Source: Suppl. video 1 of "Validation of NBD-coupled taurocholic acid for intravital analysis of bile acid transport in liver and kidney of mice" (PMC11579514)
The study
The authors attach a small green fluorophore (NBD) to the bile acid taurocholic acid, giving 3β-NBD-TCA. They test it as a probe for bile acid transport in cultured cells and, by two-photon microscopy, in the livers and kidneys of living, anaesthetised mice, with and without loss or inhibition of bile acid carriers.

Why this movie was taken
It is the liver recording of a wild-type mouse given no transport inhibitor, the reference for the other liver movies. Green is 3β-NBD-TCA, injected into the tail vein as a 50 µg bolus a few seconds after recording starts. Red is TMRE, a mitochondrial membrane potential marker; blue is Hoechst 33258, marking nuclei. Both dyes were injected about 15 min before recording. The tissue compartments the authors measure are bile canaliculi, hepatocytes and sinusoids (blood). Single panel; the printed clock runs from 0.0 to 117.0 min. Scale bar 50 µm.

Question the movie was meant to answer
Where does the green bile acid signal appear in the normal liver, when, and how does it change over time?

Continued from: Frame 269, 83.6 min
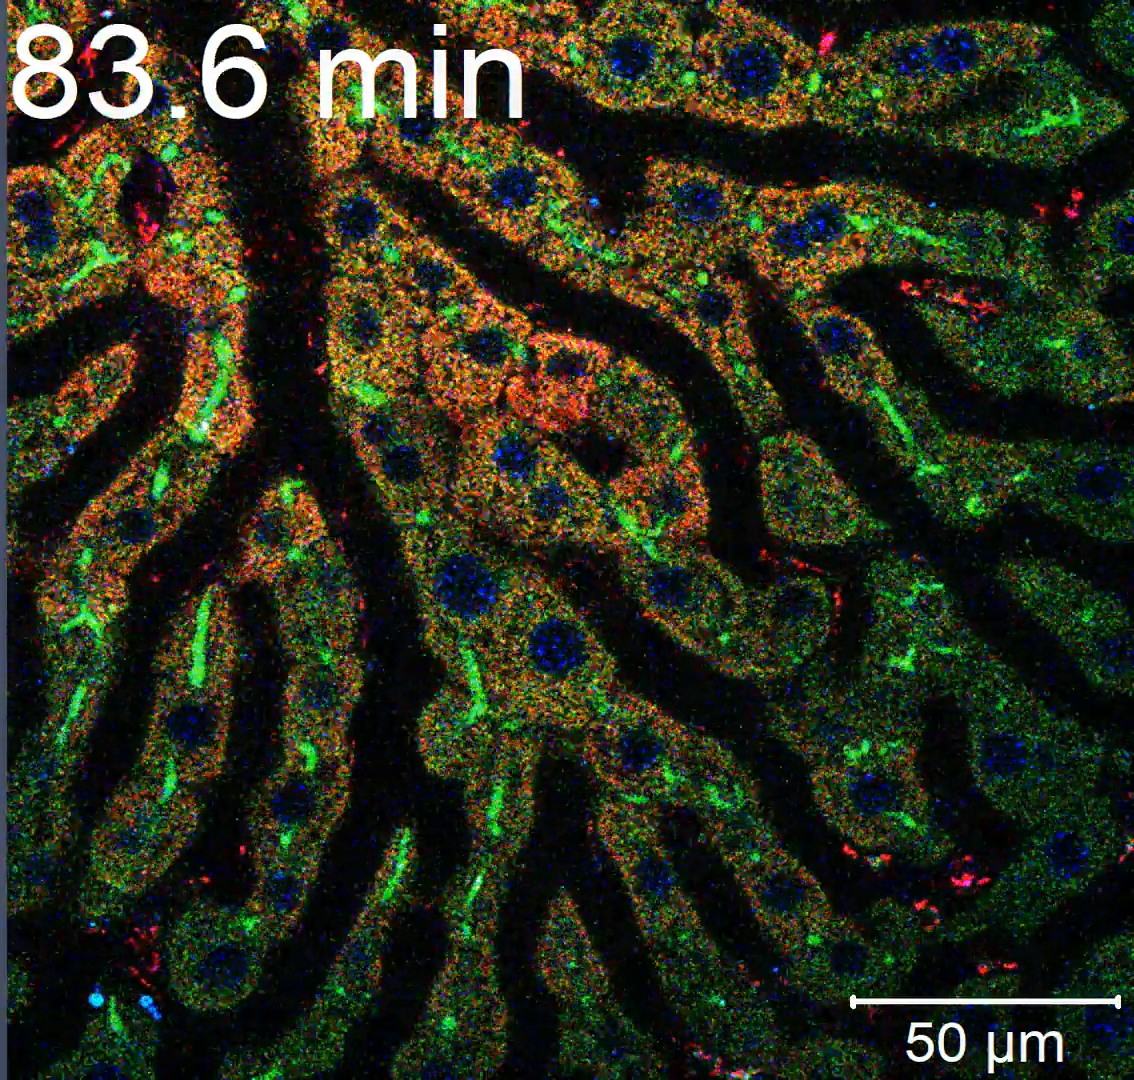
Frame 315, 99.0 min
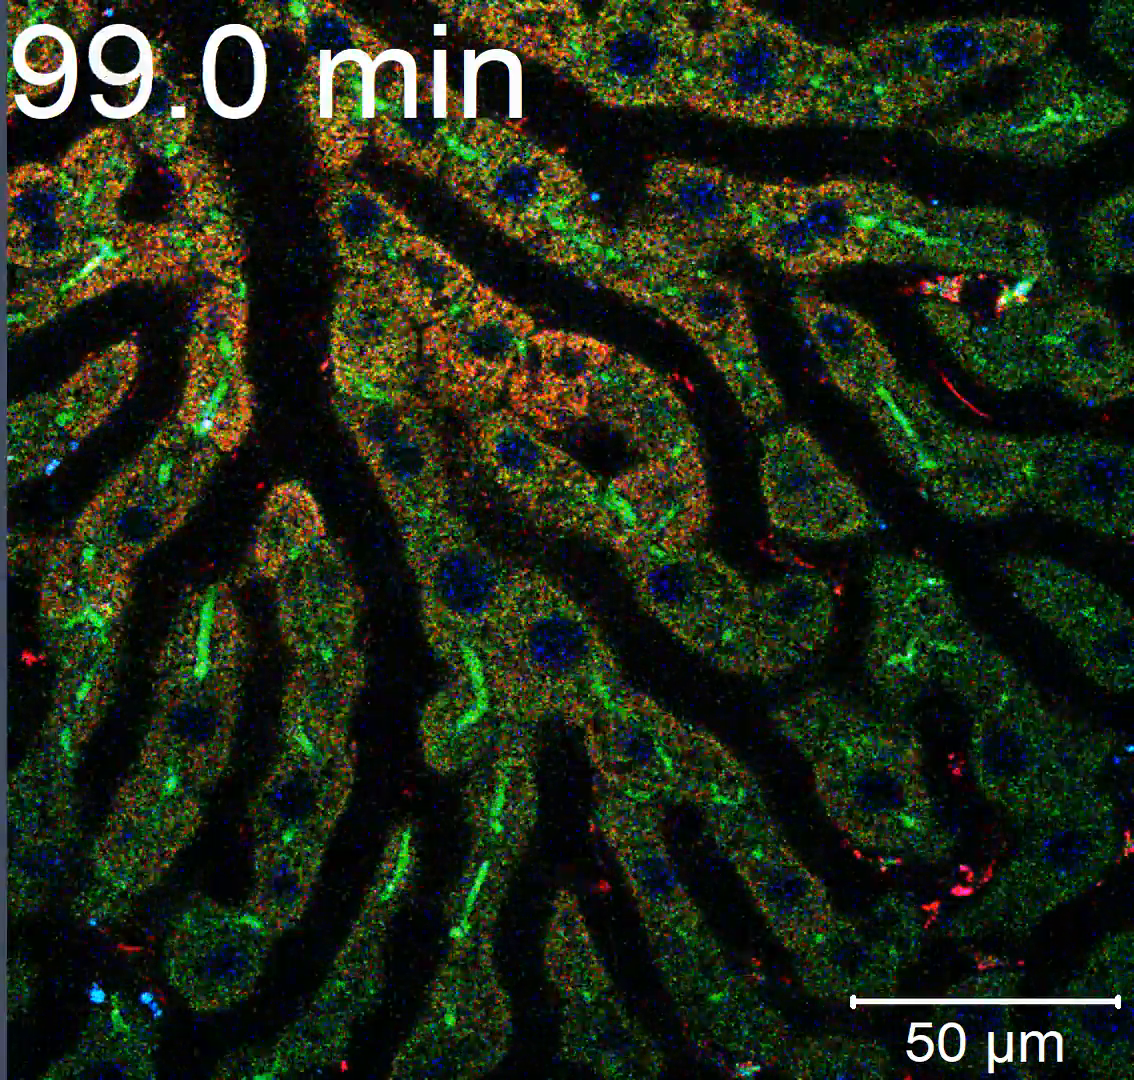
The liver remains in its slow tail, with bile acid partitioned as before: filled canaliculi, a faint hepatocyte signal and sinusoids without detectable 3β-NBD-TCA. Small focal shifts recur, but 88.6 and 99.0 min show similar planes. The curved canaliculus beside the two large-nucleus hepatocytes stays filled in most of them, so its changing length is not new filling. The brightest canaliculi are now slightly dimmer, as expected if drainage or bleaching very slowly exceeds supply. Secretion nearly matched by drainage, or little turnover, remains possible.

TMRE still falls off gradually from plate to plate and drops by more than a quarter in this interval. Washout or bleaching could explain that, and continued probe retention in canaliculi gives no sign of failing bile barriers.

Nonparenchymal and blood cells provide most of the visible change. TMRE-positive bodies come and go near the sinusoid fork, perhaps crawling leukocytes, and remain bright while hepatocytes fade. A thin curved strand at 99.0 min is absent 20 s before and after, so it is probably a stretched blood cell in passage. Another body at a sinusoid margin carries specks bright in several channels, which suggests autofluorescent or ingested material, perhaps in a Kupffer cell, more than selective bile acid uptake.

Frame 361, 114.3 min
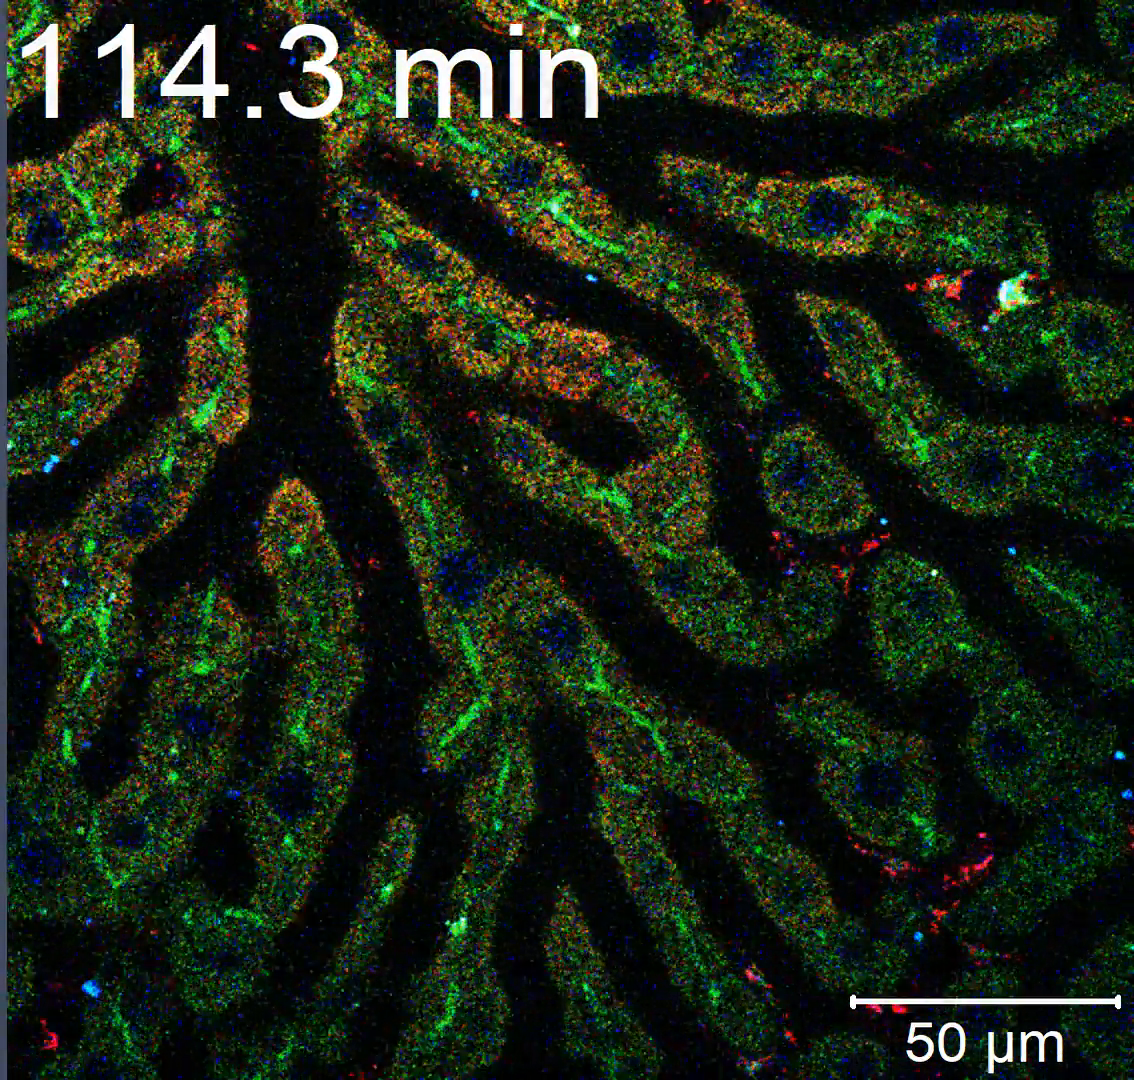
The liver ends close to the distribution it reached more than an hour ago: 3β-NBD-TCA stays concentrated in canaliculi, hepatocytes keep a faint cytoplasmic signal, and sinusoids show no detectable return. The canaliculi are not quite constant, however. They continue the slight dimming of the last interval, so slow net drainage or bleaching is probably under way. From 99.0 to 111.6 min the same plates and most canaliculi persist. By 114.3 min the plane has shifted, so narrower plates, wider sinusoids and newly traced canaliculi are not swelling, vasodilation or fresh secretion. Secretion nearly matched by drainage still cannot be told from slow turnover. Hepatocyte TMRE remains graded between plates but is now only a small fraction of its starting level. Its smooth decline shows no abrupt collapse, but cannot establish that mitochondria are still fully polarised.

TMRE-positive bodies come and go in the sinusoids below the fork, whereas those around the lower sinusoid bend persist and change shape, perhaps Kupffer cells. The speckled sinusoidal body brightens and dims with small plane shifts and is prominent from about 109 min, probably because more of its autofluorescent or ingested material lies in the plane.

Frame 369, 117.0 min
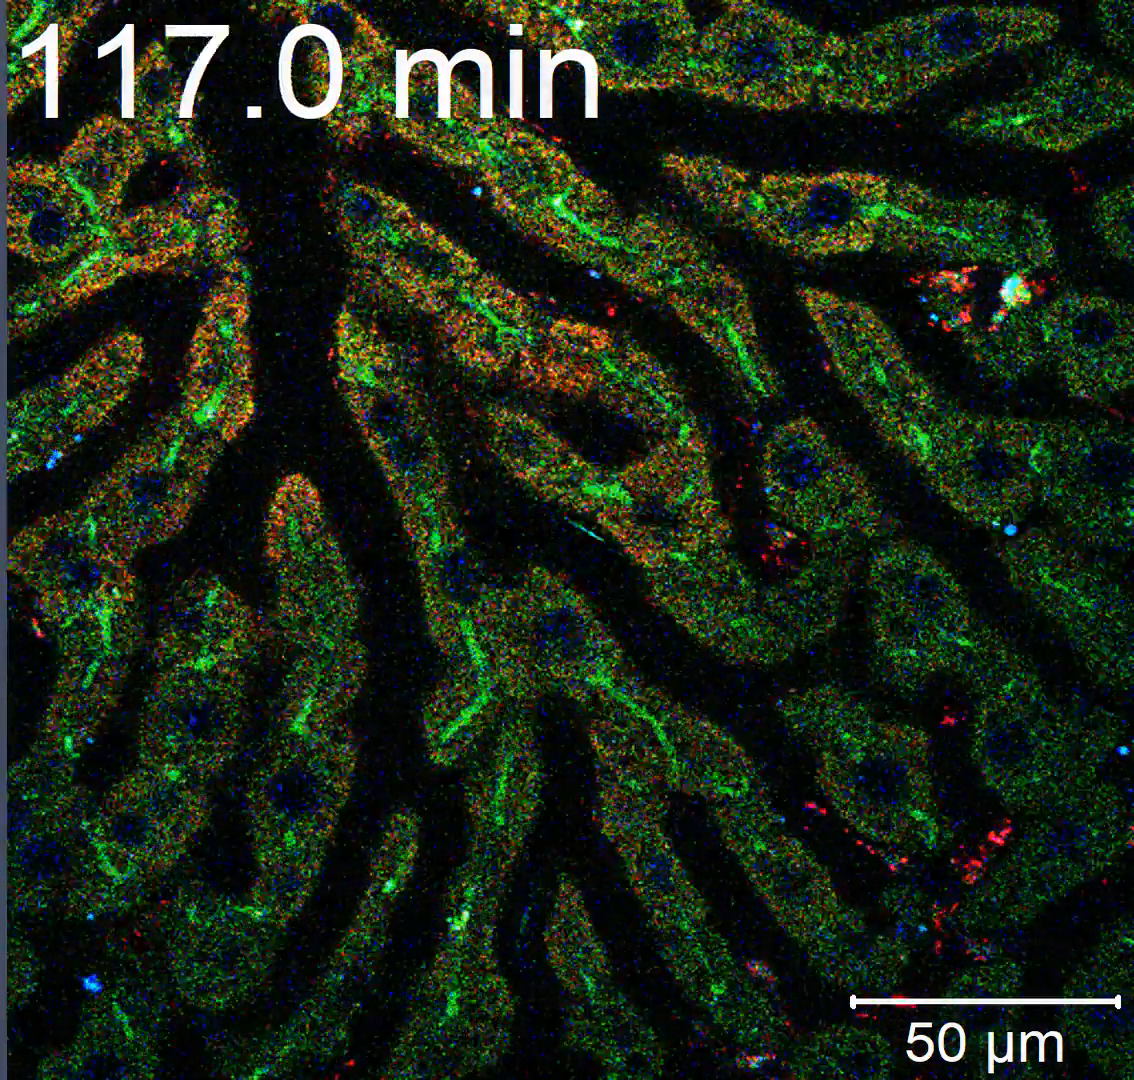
The liver holds its late distribution to the end: 3β-NBD-TCA stays concentrated in canaliculi, hepatocytes keep a faint cytoplasmic signal now close to its level before injection, and sinusoids show no detectable return. The same canaliculi persist over these last minutes. The segment that becomes traceable in the plate with the most remaining TMRE comes with a small plane change, so it is not fresh secretion, but it shows that those hepatocytes also border filled canaliculi.

The moving elements are in the blood spaces. A small TMRE-positive body appears in the sinusoid alongside that plate by 115.3 min and stays nearly in place while changing shape, too slow for free flow, so it is probably an adherent leukocyte or part of a lining cell. The bodies at the lower bend keep changing shape.

Over the whole recording, bile acid passes from blood to hepatocyte within two to three minutes, then more slowly into canaliculi over tens of minutes. This direction fits NTCP/OATP uptake and BSEP export, but only inhibition or carrier loss can assign the steps. Hepatocytes lose most of their TMRE over the same two hours, so how well energised they are at the end is unknown.

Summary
Hepatocytes move bile acid one way, from sinusoidal blood through their cytoplasm into the canaliculi sealed between them. At 0.0 min they retain TMRE, so their mitochondria are polarised, and no probe is detectable in the blood. 3β-NBD-TCA enters at about 0.3 min, filling the wide channel first and the distant sinusoids seconds later, so blood probably runs outward from that channel. Hepatocytes begin loading within seconds and peak near 3 min, largely sparing their nuclei, while the blood signal halves by about 2.3 min. Canaliculi become traceable from about 5 min and stand out by 20 min, as the cytoplasm loses half its peak rise by roughly 15 min. Uptake is therefore faster than export.

From about 30 min the system changes slowly. Canaliculi stay filled but dim slightly over the last hour, hepatocytes keep a faint signal, and no return to blood is detectable. Hepatocyte TMRE falls continuously, by more than 80% on the displayed scale, so late energetic state is uncertain. Known biology points to NTCP/OATP uptake and BSEP export. This movie does not identify the carriers, but in the companion recordings blocking NTCP alone leaves loading fast, Oatp loss alone slows blood clearance, and both together leave probe in the blood with little hepatocyte loading.

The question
The probe appears first in sinusoids (about 0.3 min), then in hepatocytes (partly loaded by 0.5, peak near 3 min, as blood clears), then in canaliculi (emerging at about 5-9.6 min, sharp by 20.3-22.3 min). Hepatocyte signal falls most before about 30 min, then forms a faint tail that ends near its level before injection. Canaliculi remain the most strongly labelled compartment through 117.0 min.

The movie answers location and order clearly. It answers late kinetics only partly, because focal shifts change which canaliculi are traced, TMRE overlaps the apparent cytoplasmic probe, bleaching is uncontrolled, and faint late signal may include autofluorescence. Comparable planes at 9.6/20.3 and 53.0/63.3 min best support clearance, then persistence.

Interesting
1. TMRE is strongest near the blood inflow and is lost from all hepatocytes, lowest throughout in distant plates. TMRE is known to be brighter periportally (PMC5316407), but similar fading in the companion livers points to dye loss or bleaching more than a response to bile acid. Weakly TMRE-labelled cells only look richer in probe; their uptake and clearance resemble their neighbours'. Confidence is high for the loss, low for its cause. Intermittent imaging and a P-glycoprotein inhibitor would test it.

2. Canaliculi stay filled for over 90 min after the blood clears, with only slight dimming. Slow, diffusion-dominated drainage (PMC7527507), continued secretion or recycling from the gut could explain this. Persistence is fairly certain, its cause is not. Photobleaching single canaliculi, with or without bile duct cannulation to divert bile, would separate these.

3. TMRE-positive bodies appear, linger and change shape in sinusoids, one lodging from about 39 min until shortly after 67 min, and a body bright in several channels arrives at about 16.6 min. They could be leukocytes and a Kupffer cell holding autofluorescent material, perhaps partly responding to imaging. Confidence is moderate that they are nonparenchymal or blood cells, low on identity. Labelling Ly6G, F4/80 and CD31, with probe-free and low-laser controls, would help.

